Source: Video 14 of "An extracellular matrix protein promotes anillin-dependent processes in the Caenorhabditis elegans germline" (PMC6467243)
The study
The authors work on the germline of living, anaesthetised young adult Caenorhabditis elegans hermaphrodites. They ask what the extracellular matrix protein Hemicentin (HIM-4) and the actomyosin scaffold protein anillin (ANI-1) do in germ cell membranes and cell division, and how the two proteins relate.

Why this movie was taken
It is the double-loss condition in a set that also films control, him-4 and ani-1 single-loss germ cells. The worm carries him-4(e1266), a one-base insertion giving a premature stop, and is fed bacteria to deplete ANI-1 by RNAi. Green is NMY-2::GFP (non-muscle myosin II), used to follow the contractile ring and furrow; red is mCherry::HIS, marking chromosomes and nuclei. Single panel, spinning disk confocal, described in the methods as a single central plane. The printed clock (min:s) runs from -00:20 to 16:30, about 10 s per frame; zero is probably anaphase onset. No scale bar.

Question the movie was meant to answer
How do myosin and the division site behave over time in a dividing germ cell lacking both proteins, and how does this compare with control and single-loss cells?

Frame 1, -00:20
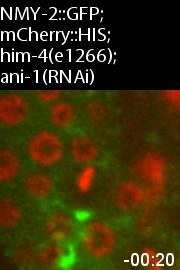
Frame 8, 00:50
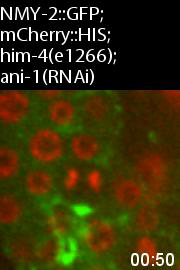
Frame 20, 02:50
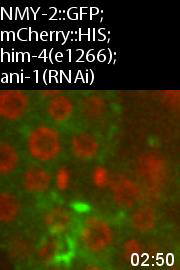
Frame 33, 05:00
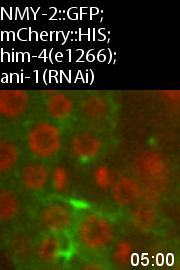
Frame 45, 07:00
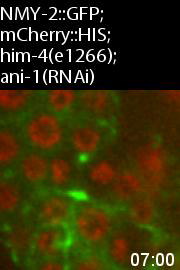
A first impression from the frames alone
A bright myosin plaque sits at the future division plane before anaphase and becomes one side of the ring. The frames show a compact, very bright NMY-2 plaque at -00:20, flat along the cell's boundary and already near the line of the metaphase plate. It stays there through anaphase. An opposite focus only becomes distinct at 04:20-05:00, after which the two behave as one lopsided ring. A classical equatorial ring should form after anaphase onset under spindle signals, so half of this site predates its expected cue. Inference: the plaque could be the cell's own rachis opening, narrowed for mitosis, which then seeds or anchors the ring. The spindle may even align to it. Similar patches occur in the companion control and single-loss cells, so this would be a general germ cell feature that does not need Hemicentin or full ANI-1.

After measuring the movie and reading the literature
Myosin patch marks furrow side before chromosomes separate
In one dividing worm germ cell lacking two scaffold proteins, a bright myosin patch, possibly part of the cell's existing connection to the shared central cytoplasm, is in place before the chromosomes part and ends up as one side of the cleavage ring, but the one normal control cell does not do this.

A worm germ cell is open on one side to a shared core, the rachis, through a bridge rimmed with myosin (established). The question is whether a bright patch seen before anaphase belongs to that apparatus and whether the cleavage ring uses it. The decisive tests (volume imaging, a bridge marker, many cells, cutting the patch) cannot be run here, and the single control came out against a general rule.

The observation holds in the one cell filmed. The patch is present and saturated at -00:20. Its alignment is looser than stated: before the chromatids part it lies 6.5-12 px, or 11-20 degrees, off the plate's line. During anaphase it stays within about 4 px of the plane between the daughters. The opposite equator remains at background for over three minutes and is clear by 04:20. The patch moves toward the chromatin, but about half of that movement is shared by neighbouring nuclei. Its summed signal steps up shortly after anaphase onset, so some later recruitment is possible. Later the two foci join.

The claim that this is a general germ cell feature fails on the available count. Two of three companion NMY-2 cells, both single-loss, have a dimmer pre-anaphase patch or arc near the plate line, and both grow after onset. The control has none there: its conspicuous patch lies about 40 px away and stays put, while a separate arc, opposite the upper focus and midway between the daughters, grows from a faint line and becomes the ring. A rachis patch can thus be mistaken for the ring.

The best reading is that this patch is rachis-side myosin, possibly the narrowed bridge rim. A stem joins it to the internal myosin network, and it is the tip of that network when the focus shifts. This is inference: one plane, no membrane marker, no resolved lumen. Whether it seeds or anchors the ring, or attracts the spindle, is untested, and a 20 s lead before anaphase cannot exclude an early spindle signal.

The paper prints this cell in Fig. 5A with the patch visible at anaphase onset; I found no comment on it, only ingression timing. The idea has precedent. The nearest paper opened, a review, describes bridges narrowed in mitosis, furrows running toward the rachis and annelid rings anchored to the old bridge, and calls the worm mechanism unresolved. What remains new is one suggestive live adult example, not a mechanism. Volume series with a bridge marker from prophase would decide.

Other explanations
1. Rachis-lining or neighbour myosin that merely sits under the plate, with the ring assembling separately and joining it (about 28%). For: V11 control does this. Its bright patch (offset 38-40 px, 68-83 degrees before anaphase) stays at x about 48 while a distinct arc at x 73-76, below the upper focus (72-76) and midway between the daughters, becomes the ring. Against: in V14 no second arc ever separates from the patch.
2. Early spindle-signalled equatorial myosin (about 12%). For: the first frame is only 20 s before time zero; V12 (thresholded sum 16,376 to 48,595 over frames 1-33) and V13 (maximum 169 to 238 by frame 13) grow after onset, and V14 shows a step at frames 5-9. Against: in V14 the patch is saturated in frame 1 while the opposite equator is at background for over 3 min.
3. Artefact (about 5%). Display scaling and saturation exaggerate brightness and ring tilt exaggerates lopsidedness. Against: the patch persists for 50+ frames and appears in Fig. 5A.
The single plane may also delay detection of the opposite side; this would shorten the apparent lag under any reading.

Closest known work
Nearest opened: PMC9669650, a review. Same: it summarises Świątek 2009 (annelid ring anchored to the existing bridge, ingressing toward and splitting it), Seidel 2018 (fixed C. elegans; bridges narrowed in mitosis below a resolvable lumen, furrow seeming to run toward the rachis) and Bauer 2021 (live larval cells; ring at an angle to a still-open bridge, later joining the rachis). It calls the worm mechanism unresolved. Left as new: one live adult cell in which a myosin patch precedes visible anaphase and becomes one ring side. Those three primary papers were not opened, so they may already show it.
PMC6224597 (opened at search words): NMY-2 corset lining rachis and bridges; the passages returned do not treat cytokinesis.
PMC11706408 (opened at search words): germline mitosis; the one passage returned is not relevant.
PMC12013513 (abstract only): anillin and one-sided furrowing in the zygote; a different cell with no bridge.
PMC8339912 and PMC4441386 (openings only): related syncytial bridge biology.

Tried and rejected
Growth of the patch by intensity: not usable, saturated; area shows no sustained rise, but the summed signal steps up at frames 5-9. The claim that the companion control shows the same: rejected by tracking patch and arc separately. In frame 1 the control band has a strong patch (about 250), a dip to 113 and a weaker line (156) beside it; by frame 24 there are two peaks with a dip to 139. Plate tilt in V13 also drops (26 to 10-12 degrees) but is unreliable. Patch angle before anaphase: V12 1-5 degrees, V13 25 then 5-8, V14 11-20, V11 68-83; four cells chosen by the authors are too few to test alignment. Conversion to micrometres not attempted (no scale bar).

